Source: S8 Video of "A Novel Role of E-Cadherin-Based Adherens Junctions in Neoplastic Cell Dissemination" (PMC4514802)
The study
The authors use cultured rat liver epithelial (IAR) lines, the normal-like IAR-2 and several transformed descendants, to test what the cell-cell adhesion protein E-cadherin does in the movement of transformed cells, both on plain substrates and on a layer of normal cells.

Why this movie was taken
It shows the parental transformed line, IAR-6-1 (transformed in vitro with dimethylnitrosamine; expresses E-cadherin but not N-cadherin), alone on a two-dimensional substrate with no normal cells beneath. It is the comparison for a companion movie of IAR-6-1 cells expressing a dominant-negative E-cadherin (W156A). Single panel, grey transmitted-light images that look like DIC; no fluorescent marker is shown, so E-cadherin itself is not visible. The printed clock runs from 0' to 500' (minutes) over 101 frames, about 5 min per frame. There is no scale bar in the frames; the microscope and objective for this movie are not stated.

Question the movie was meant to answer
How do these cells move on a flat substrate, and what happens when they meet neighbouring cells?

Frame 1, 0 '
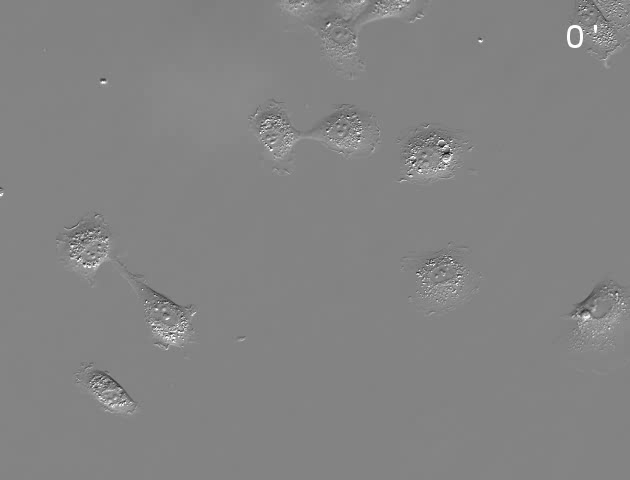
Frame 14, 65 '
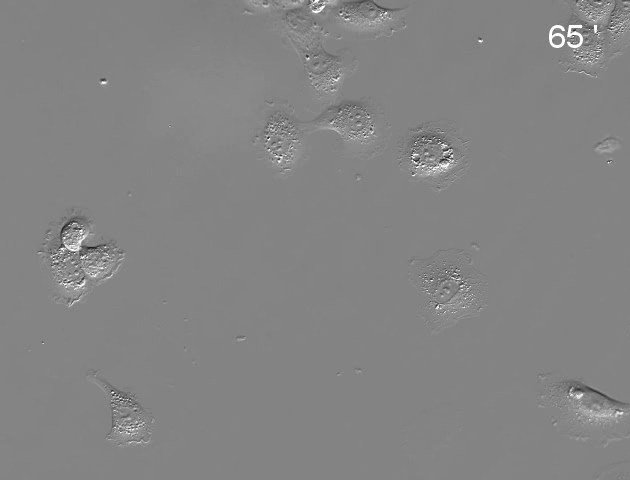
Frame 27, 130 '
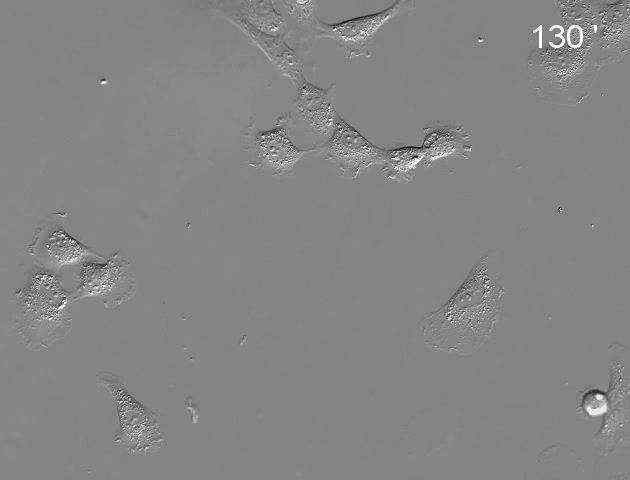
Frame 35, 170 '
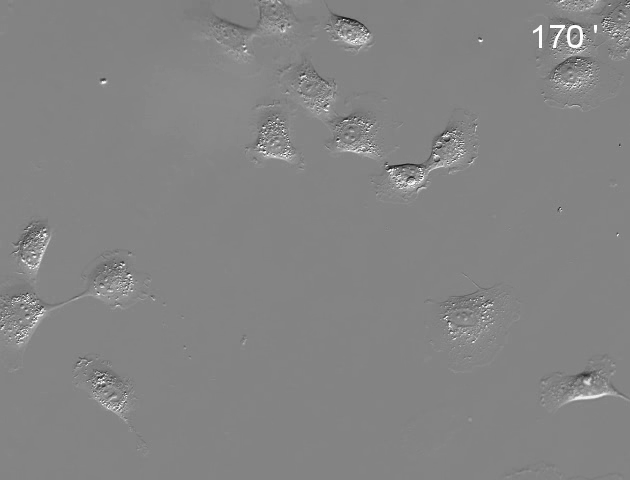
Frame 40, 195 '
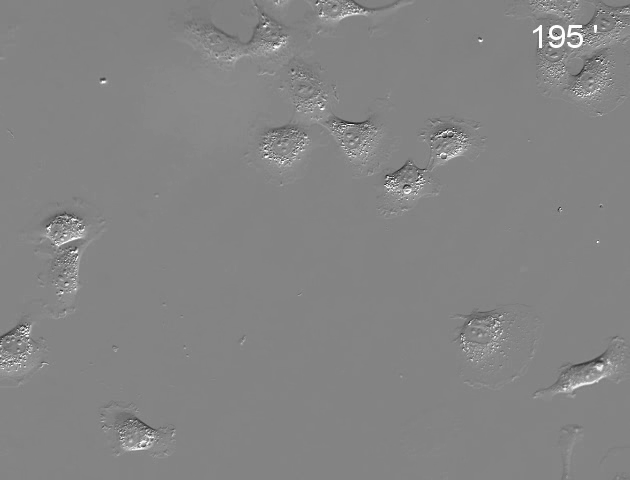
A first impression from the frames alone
A tether relocates a dividing cell onto its neighbour within one frame interval. Seen: the bridged cell is a spindle at 10' and a smooth sphere against its neighbour at 15', more than two rounded-cell diameters away. It divides there. Established: cells largely dismantle focal adhesions at mitotic entry. Inference: stored tension in the bridge moved the cell once the substrate grip was lost, so intercellular links could retrieve dividing cells and counter dispersal. The untethered vacuolated cell rounds without a comparable jump, which fits.

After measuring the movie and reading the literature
Cell rounding to divide snaps onto its neighbour
A stretched, transformed rat liver cell joined to a neighbour by a thin strand balled up and moved about 45 micrometres onto that neighbour within five minutes, then divided there; another dividing cell with no attached strand jumped almost as far and drifted back, so the contact may fix where the cell ends up rather than drive the jump.

The event is real, and it is one cell. At 10' a spindle is stretched between a neighbour and a ruffling far tip; at 15' a sphere sits against the neighbour, and by frame 9 it has divided. It moved 72-81 px, about two rounded-cell diameters or 45 um, in one five-minute interval. Neighbouring cells moved about 5 px or less and the frame difference was ordinary, so drift and splicing are excluded.

The tests of cause could not be run: nothing is labelled, the strand was not cut, and no mutant cell offers a matching tethered spindle. The comparison that could be run went mostly against a tether-specific force. In the E-cadherin mutant movie a cell with no attached strand jumped 68 px, 0.84 of the tethered cell's distance, or 0.45 against 0.57 of cell length. The first reader's control was a disc (aspect 1.12 against 4.59) and a poor match. A second S8 dividing cell, touching several neighbours, moved 31 px away from one of its bridges, which broke. A mutant cell lying beside a neighbour hardly moved.

The simplest reading is ordinary mitotic rounding: the free end lets go and the body contracts to whatever still holds. The sphere landed at the neighbour end of the spindle's own 141 px extent, which needs no separate spring.

One narrower difference survives. Both S8 dividing cells with clear neighbour contacts before rounding (2 of 2) rounded at a contact end of their footprint; one did not rebound and the other drifted back only from 31 to 25 px in the next frame. The other three jumpers (3 of 3) recoiled towards mid-footprint: 34 to 4, 39 to 15 and 68 to 9 px. Two of those three have processes leaving the frame, so their tether status is unknown, and the third later failed to divide cleanly. This suggests, without showing, that a neighbour contact holds the rounded cell in place. It does not show that E-cadherin does so.

Retrieval against dispersal is not supported: a daughter was clear of the group by about 170-180'.

The paper does not report the event. Fig 6 shows the pair at 0' and next 160'; Figs 1 and 7 and S1 Table do not bear on it. The nearest known result is that mitotic cells weaken matrix adhesion and strengthen adhesion to neighbours (PMC10104879). What is left as new is a single live example of where that can put a stretched cell. The decisive test is ten-second imaging with E-cadherin and paxillin, comparing tethered and free spindles of equal length.

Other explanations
1. The cell's own rear anchorage to glass, beside rather than on the neighbour, was the last hold; about 20%. For: the strand tapers into the cell body; G reached one end of its own footprint without an attached strand. Against: A moved further onto the neighbour and did not rebound.
2. Stored tension in an intercellular bridge, beyond body contraction, supplied the motion (first reader's mechanism); overlaps with the best explanation, about 20% as the main driver. For: largest displacement of the events measured, along the bridge. Against: G 68 px without an attached strand; D moved away from one of its bridges; A's neighbour shifted only about 4 px.
3. The cell crawled, then rounded; about 5%. Against: at 10' it was stretched with a ruffling tip at the far end. 5 min sampling does not strictly exclude it.
4. A different floating cell landed as the spindle left; below 2%. One vanishes and one appears, at the spindle's own contact.
5. Drift, splice or missing frames; below 1%.

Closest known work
Nearest: PMC10104879 (opened at passages): mitotic cells weaken matrix adhesion and strengthen adhesion to neighbours. Same: neighbour contact can outlast substrate grip. Differs: force spectroscopy and staining, no relocation along a process. Left as new: one live example of a stretched cell rounding at the neighbour end of its process.
PMC7614879 (opened): Ras rounding force severs retraction fibres and daughters leave the mother footprint. Differs: no neighbour tether.
PMC5702049 (opened): a basal process guides daughters in gut organoids. Differs: basement-membrane anchor.
PMC5505699 (opened): mitotic de-adhesion lets a cell enter a neighbour. Differs: engulfment.
PMC2779654 (opened): same lines; IAR-2 contacts disrupted only in mitosis; no such jump in passages read.
PMC9106588 (abstract only): focal adhesion disassembly at mitotic entry.

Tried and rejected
Whole-field phase correlation was unusable as a drift measure because moving cells dominate it; cell masks were used instead. Automatic masks merged touching cells for D, G, H and I before rounding; D and G were re-measured with restricted masks, H and I stay by eye. My first value for G (60 px) and F (33 px), read from the picture, became 68 and 39 px by mask. 'Untethered' for C and F was withdrawn because their processes leave the frame. S9 left cell rounded in frames 5-7 and respread undivided: excluded. G furrowed and then came back together as one spreading cell, so it looks like a failed division, yet it did enter one. B was the first reader's control, but it was a disc (aspect 1.12), so a poor match for a spindle (4.59).

